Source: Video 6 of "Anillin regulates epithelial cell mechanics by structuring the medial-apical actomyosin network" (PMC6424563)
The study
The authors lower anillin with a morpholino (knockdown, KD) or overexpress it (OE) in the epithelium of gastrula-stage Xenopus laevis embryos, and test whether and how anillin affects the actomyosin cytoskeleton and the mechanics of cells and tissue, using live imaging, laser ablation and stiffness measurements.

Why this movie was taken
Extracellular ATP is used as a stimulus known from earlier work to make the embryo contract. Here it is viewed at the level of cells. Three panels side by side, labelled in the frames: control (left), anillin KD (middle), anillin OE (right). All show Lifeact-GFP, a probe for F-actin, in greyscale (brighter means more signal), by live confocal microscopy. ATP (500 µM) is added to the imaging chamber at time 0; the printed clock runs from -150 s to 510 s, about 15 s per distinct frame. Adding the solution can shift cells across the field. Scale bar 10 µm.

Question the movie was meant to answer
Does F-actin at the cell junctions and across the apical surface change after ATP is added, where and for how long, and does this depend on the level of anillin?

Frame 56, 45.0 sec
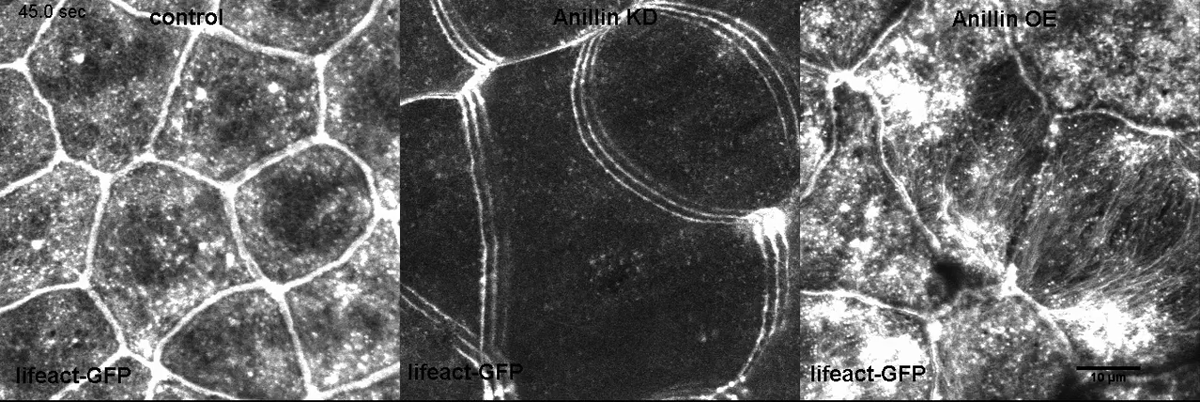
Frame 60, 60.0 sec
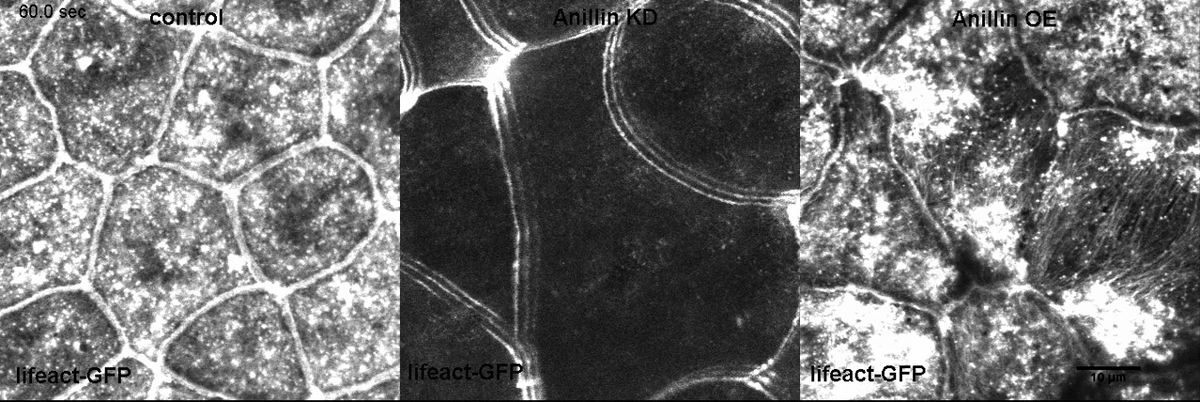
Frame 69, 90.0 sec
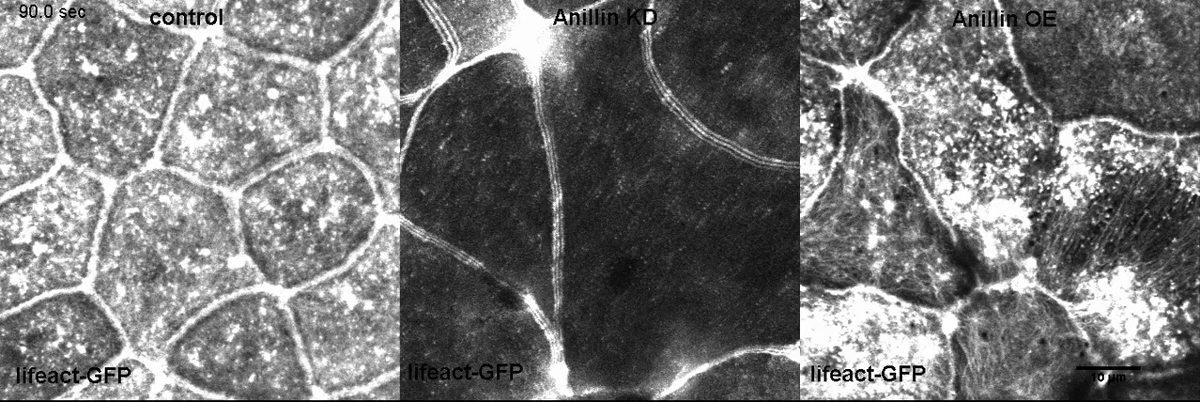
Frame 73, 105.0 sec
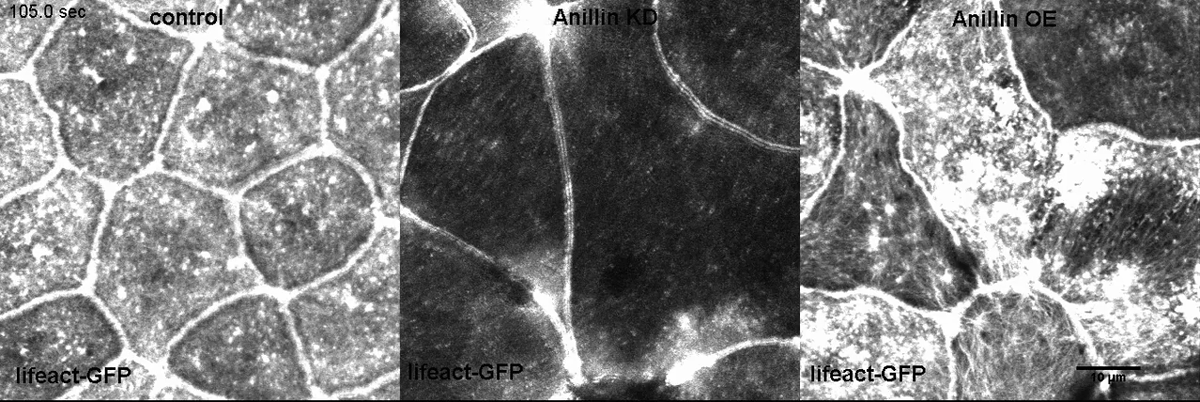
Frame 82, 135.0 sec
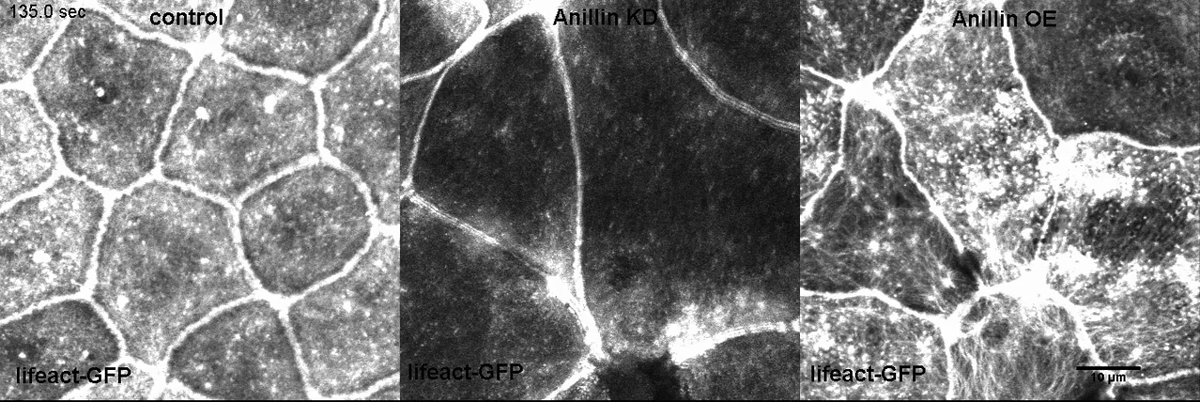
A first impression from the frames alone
Internal mosaic comparison: a bundle-free cell starts its surge with its neighbours but clears far sooner. Seen: the upper-right cell has no long bundles before ATP. It fills with granules at 45 s in the same frame as its neighbours, but has lost most of them by 90 s and returns to a fine, dim cortex. The adjoining large cell peaks near 105 s and keeps patches, puncta and bundles for minutes. Inference: if missing bundles mean less excess anillin, anillin level may set how long ATP-induced actin lasts and what it becomes, more than whether or when it starts. This comparison shares embryo, ATP arrival and imaging, so it avoids the main weakness of comparing panels. It would weaken the idea that extra anillin causes the earlier onset.

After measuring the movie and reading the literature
One cell's actin burst ends early
After ATP, one cell without actin cables in the anillin-overexpressing sheet flashed with actin and dimmed within about 45 seconds, but a second cell there did nearly the same and all eight control cells measured stayed bright for minutes, so this one cell does not show that anillin sets how long the response lasts.

When ATP reaches a frog gastrula epithelium, the apical cortex fills for a while with granular F-actin. The first reader noticed that in the anillin-overexpressing (OE) panel one cell without long bundles, at upper right, finishes this response before its bundled neighbours, and proposed that anillin level sets its duration. What that idea needs, anillin measured per cell across many cells, cannot be done here: there is no anillin channel and only one bundle-free cell.

The brief burst itself is in the pixels. The cell rises from 43 to 131 grey levels by 60 s and is at 77 by 90 s, above half-maximum for 45 s; four of four sub-regions agree and almost nothing is clipped. The central cell stays above half for 255 s and the right cell's rim for 165 s. But the contrast is not simply bundle-free against bundled. The left triangular cell, sparsely bundled beforehand and clearly bundled later, starts, peaks and fades almost identically (60 s). The most aligned cell, at bottom left, has halved by 120 s, though it is heavily clipped. In eight regions of seven cells neither alignment nor baseline predicts duration significantly; both trends run the reader's way, the two least aligned cells are the two briefest, and the sample cannot exclude a relation. Nor is onset shared everywhere: the middle of the right cell dims first and peaks near 270 s.

The strongest evidence against the idea is the control panel. Those cells carry normal anillin and no bundles, yet eight of eight stay above half for 165-255 s; the fifth percentile of overlapping random control regions is 150 s. Lack of excess anillin alone therefore does not give a brief burst. The limit is that this is another embryo, where ATP arrival or focus may differ.

The premise that missing bundles mean no excess anillin is reasonable but imperfect: in Video 3 two of two labelled cells are bundled and none of five usable unlabelled ones, while Fig 2A contains a cell with low medial anillin and visible bundles.

Focus is a further caution. The cell's own junction dims and shifts exactly while the surge is bright, then recovers, and a later step brightens most regions together. Opposite changes in adjacent cells argue against focus alone.

The paper shows this field in Fig 4D with the cell already dim, but plots only means; it reports longer whole-embryo contraction with OE. Brief apical F-actin flashes followed by brighter junctions are known after wounding (PMC10918254). What remains is one early-fading cell, cut by the frame edge, of unknown cause. Tagged anillin in ATP-treated mosaic embryos would settle it.

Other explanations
A. Anillin level sets duration and final form (reader), about 10%. For: the 2 least aligned OE cells are briefest; tagged anillin matches bundling in Video 3 (2 of 2 labelled, 0 of 5 unlabelled); whole-embryo contraction lasts longer with OE. Against: 8 of 8 control cells last 165-255 s; mean F-actin in Fig 4E stays raised similarly in control and OE; in Fig 2A at least one cell with low medial anillin has bundles. Survives only if UR has less than normal anillin or the embryos saw ATP differently. Anillin not measured.
B. Strongly contracting OE neighbours shorten the burst in a weak cell, about 10%. For: UR is brief against controls and its border is displaced. Against: no force or area can be measured, UR is cut by the frame, and the left cell is equally brief in another setting. Untested.
C. Mainly focus or bulging artefact, about 15%. For: the surge mirrors junction dimming and displacement; a later step raises most regions together. Against: granules triple fine texture; UR falls at 60-90 s while central and right-rim signals rise in the same frames.
D. Low Lifeact in UR, about 5%. It could explain the dim baseline: 5 usable unlabelled cells in Video 3 range 27-68 in Lifeact with similar anillin. It does not by itself shorten the time course.

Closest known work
PMC6424563 (opened): same movie; longer whole-embryo contraction with anillin OE; cell burst size and mean time course. What it leaves: per-cell decay within the OE field.
PMC10918254 (nearest outside paper; passages opened): wounding of Xenopus epithelium gives an apical F-actin rise for about 30 s per cell, then a longer junctional rise. Same kind of brief burst followed by bright junctions as in UR; differs in stimulus and without anillin manipulation in the passages read.
PMC12516192 (passages opened): ATP acts through P2Y2 in this tissue; blocking myosin II shortens contraction. Tissue-level duration only.
PMC12013513 (abstract only): anillin limits RhoA effectors in C. elegans cytokinesis; different system.
Left as new: only that one bundle-free cell in one ATP-treated OE field has a burst briefer than all 8 control cells measured.

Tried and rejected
Clipping as the cause of UR's short burst: rejected, 2% clipped; it does affect the bottom-left cell. ROI placement: 4 of 4 UR sub-boxes agree. Correlation of duration with coherence or baseline: not significant, underpowered. Pure focus loss: unlikely, since neighbouring regions move in opposite directions in the same frames, but partial influence not excluded. Granularity as a measure: fails to find the visible, clipped surge in the bottom-left cell, so its null there does not count. Video 4 as a second test of decay: rejected, the sample leaves the focal plane. Video 3 'Rbot' box discarded (it covers the scale bar), and the bottom-left coherence may be raised by its thin box near a junction.

